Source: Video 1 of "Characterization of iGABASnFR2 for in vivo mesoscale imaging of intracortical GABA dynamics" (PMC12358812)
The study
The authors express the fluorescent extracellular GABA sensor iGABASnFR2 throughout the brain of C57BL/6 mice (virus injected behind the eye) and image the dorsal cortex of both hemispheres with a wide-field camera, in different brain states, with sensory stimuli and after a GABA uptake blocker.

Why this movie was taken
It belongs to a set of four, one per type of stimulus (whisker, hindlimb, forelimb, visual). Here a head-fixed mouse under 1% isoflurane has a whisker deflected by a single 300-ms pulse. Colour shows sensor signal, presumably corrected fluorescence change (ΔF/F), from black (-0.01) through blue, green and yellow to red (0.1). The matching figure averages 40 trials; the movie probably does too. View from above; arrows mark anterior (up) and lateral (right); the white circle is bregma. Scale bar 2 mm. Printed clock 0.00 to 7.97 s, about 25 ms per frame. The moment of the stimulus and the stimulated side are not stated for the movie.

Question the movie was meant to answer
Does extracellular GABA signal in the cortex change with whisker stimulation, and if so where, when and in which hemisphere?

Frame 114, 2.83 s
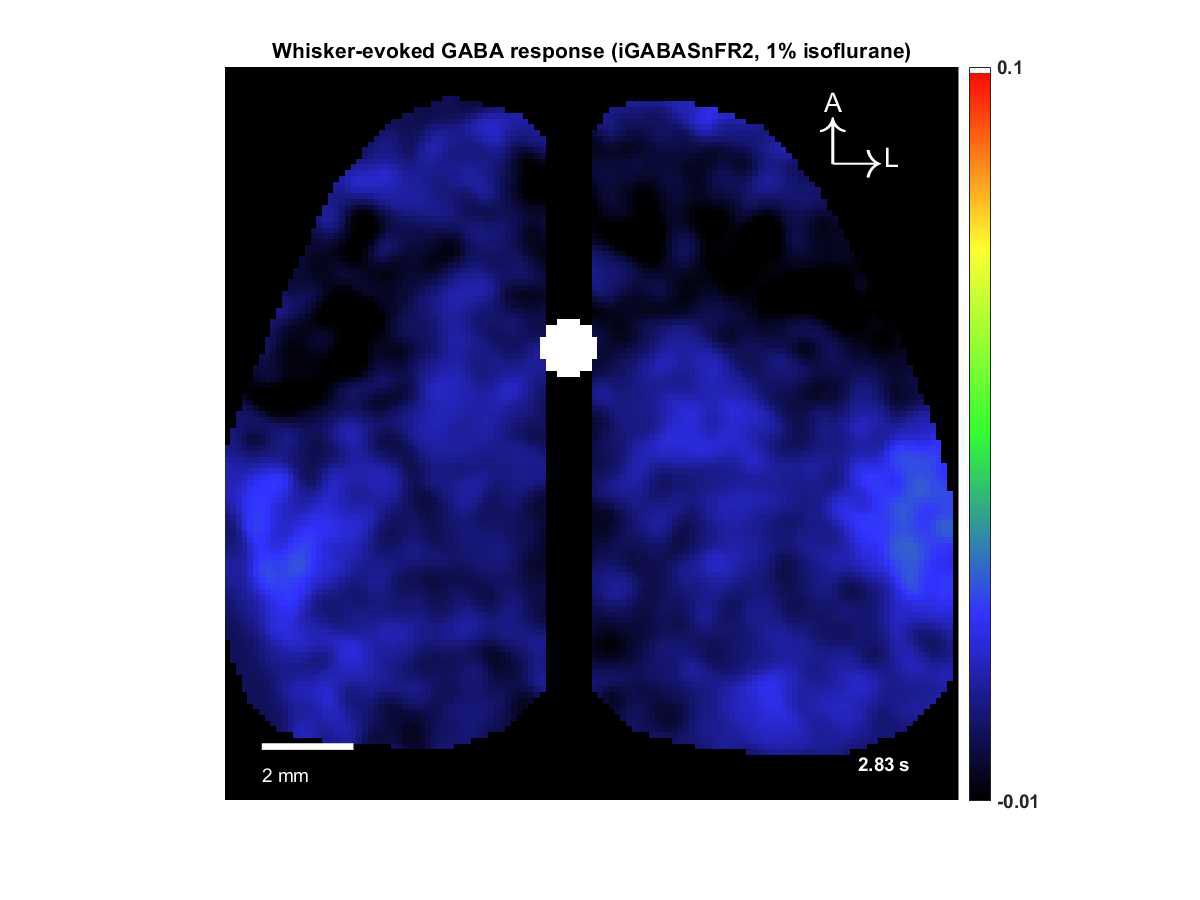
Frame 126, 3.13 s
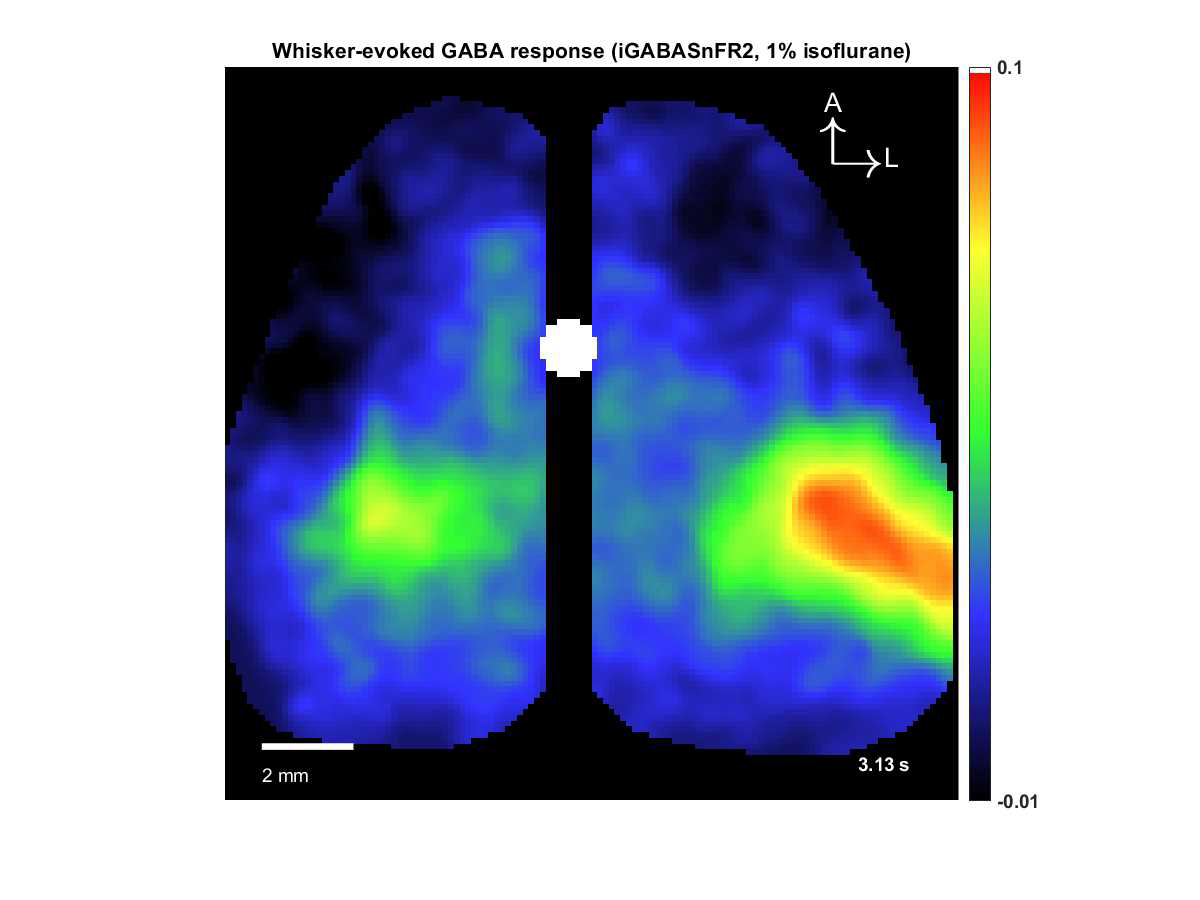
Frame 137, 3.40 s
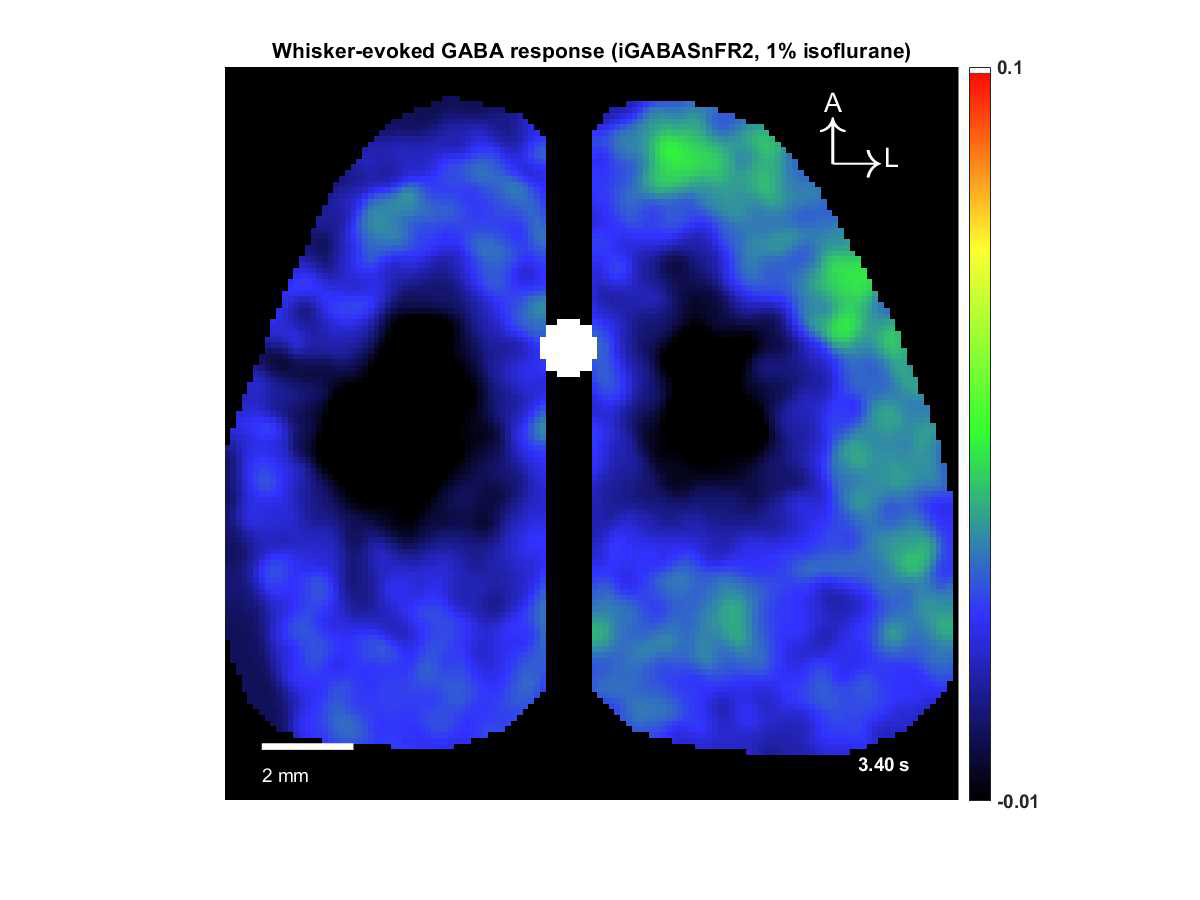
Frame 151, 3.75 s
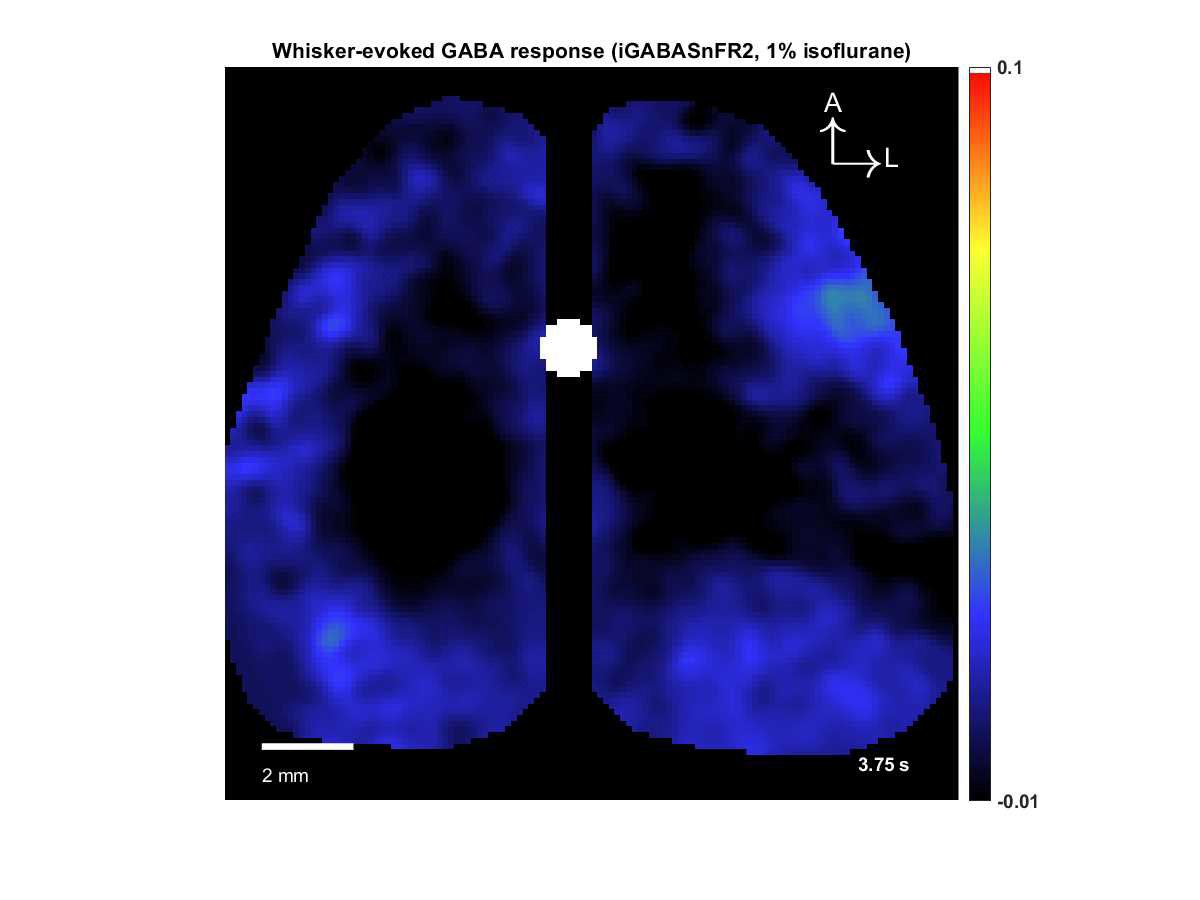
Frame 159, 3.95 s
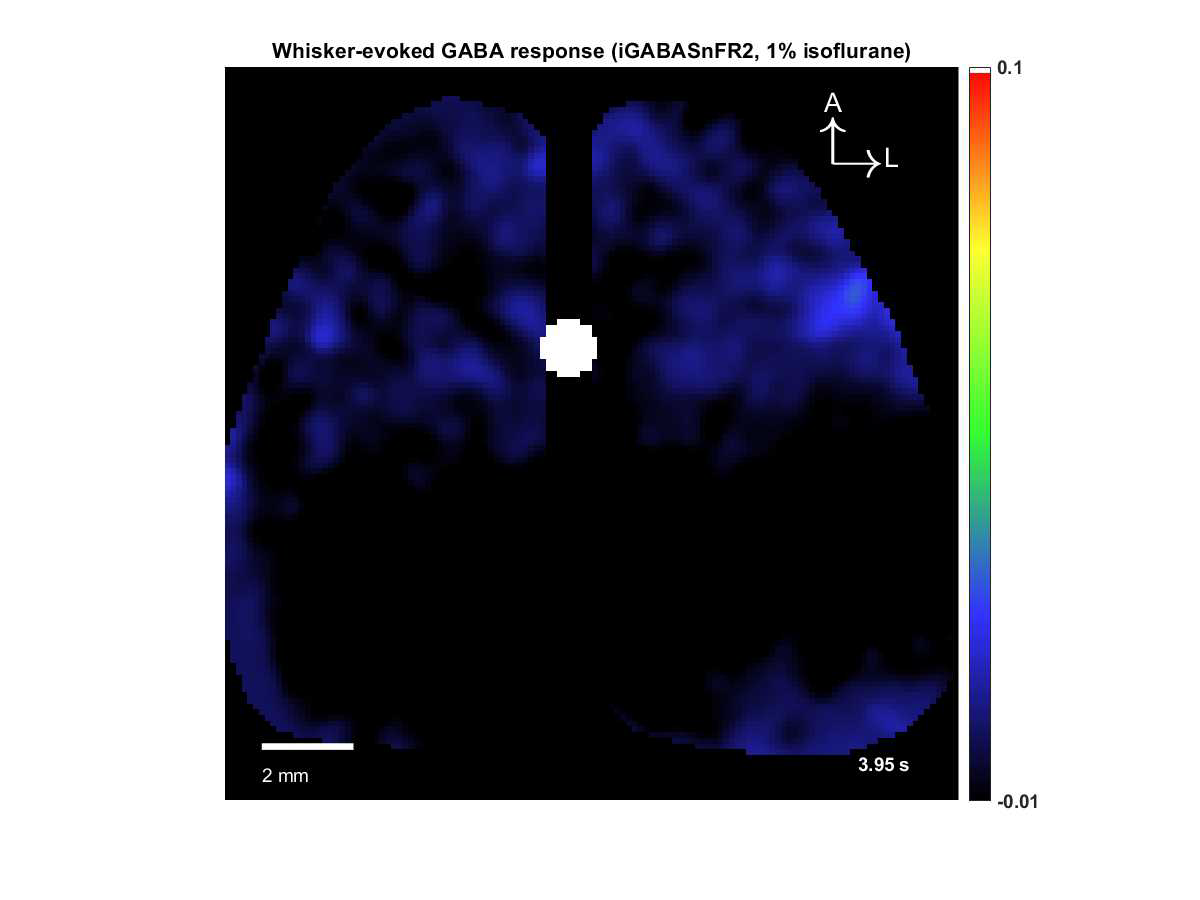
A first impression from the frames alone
Paired GABA-signal holes open in limb cortex inside a raised surround just after the whisker response. Seen: by 3.40 s a compact zone in each hemisphere lies at or below -1%, while a nearly complete ring of frontal, lateral and posterior cortex holds about 1-4%. The holes are roughly mirror-symmetric although the evoked response was strongly right-sided, and they are centred away from the barrel maximum. Known from the notes: on the right the hole fits the limb area of the companion recordings, where a similar dip recovered too fast for blood volume. Inference: whisker input may trigger a bilateral pause of tonic interneuron firing in non-stimulated body areas, for example through VIP-cell disinhibition, a thalamic pause or withdrawal of excitation. Extracellular GABA falling in a neighbouring body map is a less expected outcome than surround inhibition, which would predict a rise.

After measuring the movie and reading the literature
Limb cortex GABA signal dips after whisker touch
In one trial-averaged whisker movie from an anaesthetised mouse, the GABA-sensor signal in the limb areas of both hemispheres rises briefly and then drops below baseline while the cortex around is still raised; a later dip in limb cortex also follows limb and visual stimuli, so it is probably part of a general after-response dip rather than a special whisker-to-limb effect.

What could not be tested comes first: single trials, values below the display floor, the reflectance channel and neuronal firing. Cause and mechanism are therefore open, and the whisker pattern rests on one averaged movie.

A 300-ms whisker pulse begins at 3.0 s. The signal peaks in right barrel cortex, with a weaker left partner. As it fades, two dark patches open beside bregma while frontal, lateral and posterior cortex stays raised. By frame 138 nearly all pixels in both are at the floor, with surrounds near 0.8 and frontal cortex 1.7 in display units x100. The full picture lasts frames 137-143 and returns at 148-151. Limb responses from companion movies overlap the patches fully on the left, by about half on the right.

Three corrections matter. Limb cortex is not silent first: it rises to about 3, then falls through zero at 3.33-3.38 s. The dip then spreads until 94% of the field is at the floor by 4.3-4.8 s, before a broad rise. And the figure labels the scale in percent, so the floor is probably 0.01%, not 1%.

A post-stimulus trough and later rise occur in 4 of 4 movies, and limb cortex leads most other pixels in 3 of 4 (94%, 84%, 72%; forelimb 53%). I read the holes as the early part of a general after-response dip, perhaps the active-then-silent cycle described in calcium recordings under isoflurane (PMC9722264). That is inference.

Several results weaken it. Trough maps agree well for only one pair of stimuli (rho 0.59). The late rise in the visual movie is smaller than its own pre-stimulus maximum. Much of the pre-stimulus display is already clipped, and a location-free search found equally strong paired dips at other times. In the group traces, M1 and barrel cortex go below zero together.

The idea of a pause in non-stimulated body maps keeps some support: limb cortex dips sooner after whisker or visual than after limb input (2 v 2 movies). A learned whisker-triggered drop in orofacial cortex is known in awake mice (PMC8285666). But limb cortex also dips after limb stimuli, and no cell type was tested.

Whether this is GABA is unsettled. The control map spans -0.5 to 0.9%, too coarse for this size, and scaled reflectance was subtracted. Early timing argues against blood volume; the late barrel dip argues against a linear filter.

The paper prints the holes in Fig. 2a(i) but describes only increases. What remains new is the limb location and early timing, in one movie.

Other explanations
1. Stimulus-driven suppression of non-stimulated body maps (reader's idea; about 12%). For: limb cortex reaches the low threshold at 0.35-0.48 s after whisker or visual input but 0.53-0.80 s after limb input (2 v 2 movies; forelimb threshold lower, -0.02 against -0.009); 'weaker response, earlier trough' fails inside the whisker movie (rho -0.56). Against: the area first rises; it also dips after its own stimulus; the visual baseline was raised before the stimulus (hole mean 0.021). VIP or thalamic mechanism: no evidence, untested.

2. Blood-volume or regression residue (about 16%). For: scaled reflectance is subtracted; the signal is probably hundredths of a percent; the cpSFGFP montage spans -0.5 to 0.9%, too coarse to show the hole, and its traces wander by several hundredths of a percent. Against: fall complete 0.4 s after stimulus onset and away from the strongest response. The later global trough is more exposed.

3. Filter undershoot (about 5%). The recordings are band-pass filtered, but a linear filter would give the deepest early dip at the barrel peak (about 9), which was about 0.1 at 3.5 s when the limb areas were at the floor.

4. Leftover spontaneous waves in a 40-trial mean (about 7%). For: pre-stimulus swings of several units; no unique score in the location-free search. Against: a post-stimulus trough in 4 of 4 movies.

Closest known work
PMC12358812 (source; opened): same holes and undershoots plotted, not described.

PMC9722264 (opened at passages), nearest to my reading: mice under isoflurane show evoked slow waves separated by silent periods with a refractory time (about 2 s). Same: evoked activity, then quiet, under isoflurane. Differs: calcium and field potentials, deeper isoflurane; the passages read do not describe a limb-first trough, and GABA was not imaged.

PMC8285666 (opened at passages), nearest to the first reader's idea: whisker deflection in trained awake mice rapidly suppresses a neighbouring body map (orofacial sensorimotor cortex) in calcium and spikes. Differs: awake, learned, orofacial, not GABA.

PMC6803494, PMC7900541 (abstracts only): evoked K-complex silence; up and down states under anaesthesia.
PMC12999171, PMC13735383 (abstracts only): GABA sensor and clearance; openings mention no stimulus-evoked fall.

Left as new: only the limb location and early timing of a GABA-sensor dip, in one whisker movie.

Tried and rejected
Location-free paired-hole search: did not single the event out. 'Weak response means early trough': rejected in the whisker movie, rho -0.56. One common trough map for all stimuli: mostly rejected, rho 0.59 for one pair, 0.44 for another, the rest -0.07 to 0.17. True depth: not measurable; in the forelimb movie's deeper scale (floor -4) the limb ROI reaches -3.9 with 49% of pixels clipped, against a pre-stimulus minimum of -2.9. Timing before 0.2 s cannot be read because the onset search starts there. Frame duplication: none. First colour-bar probe missed the bar, redone.

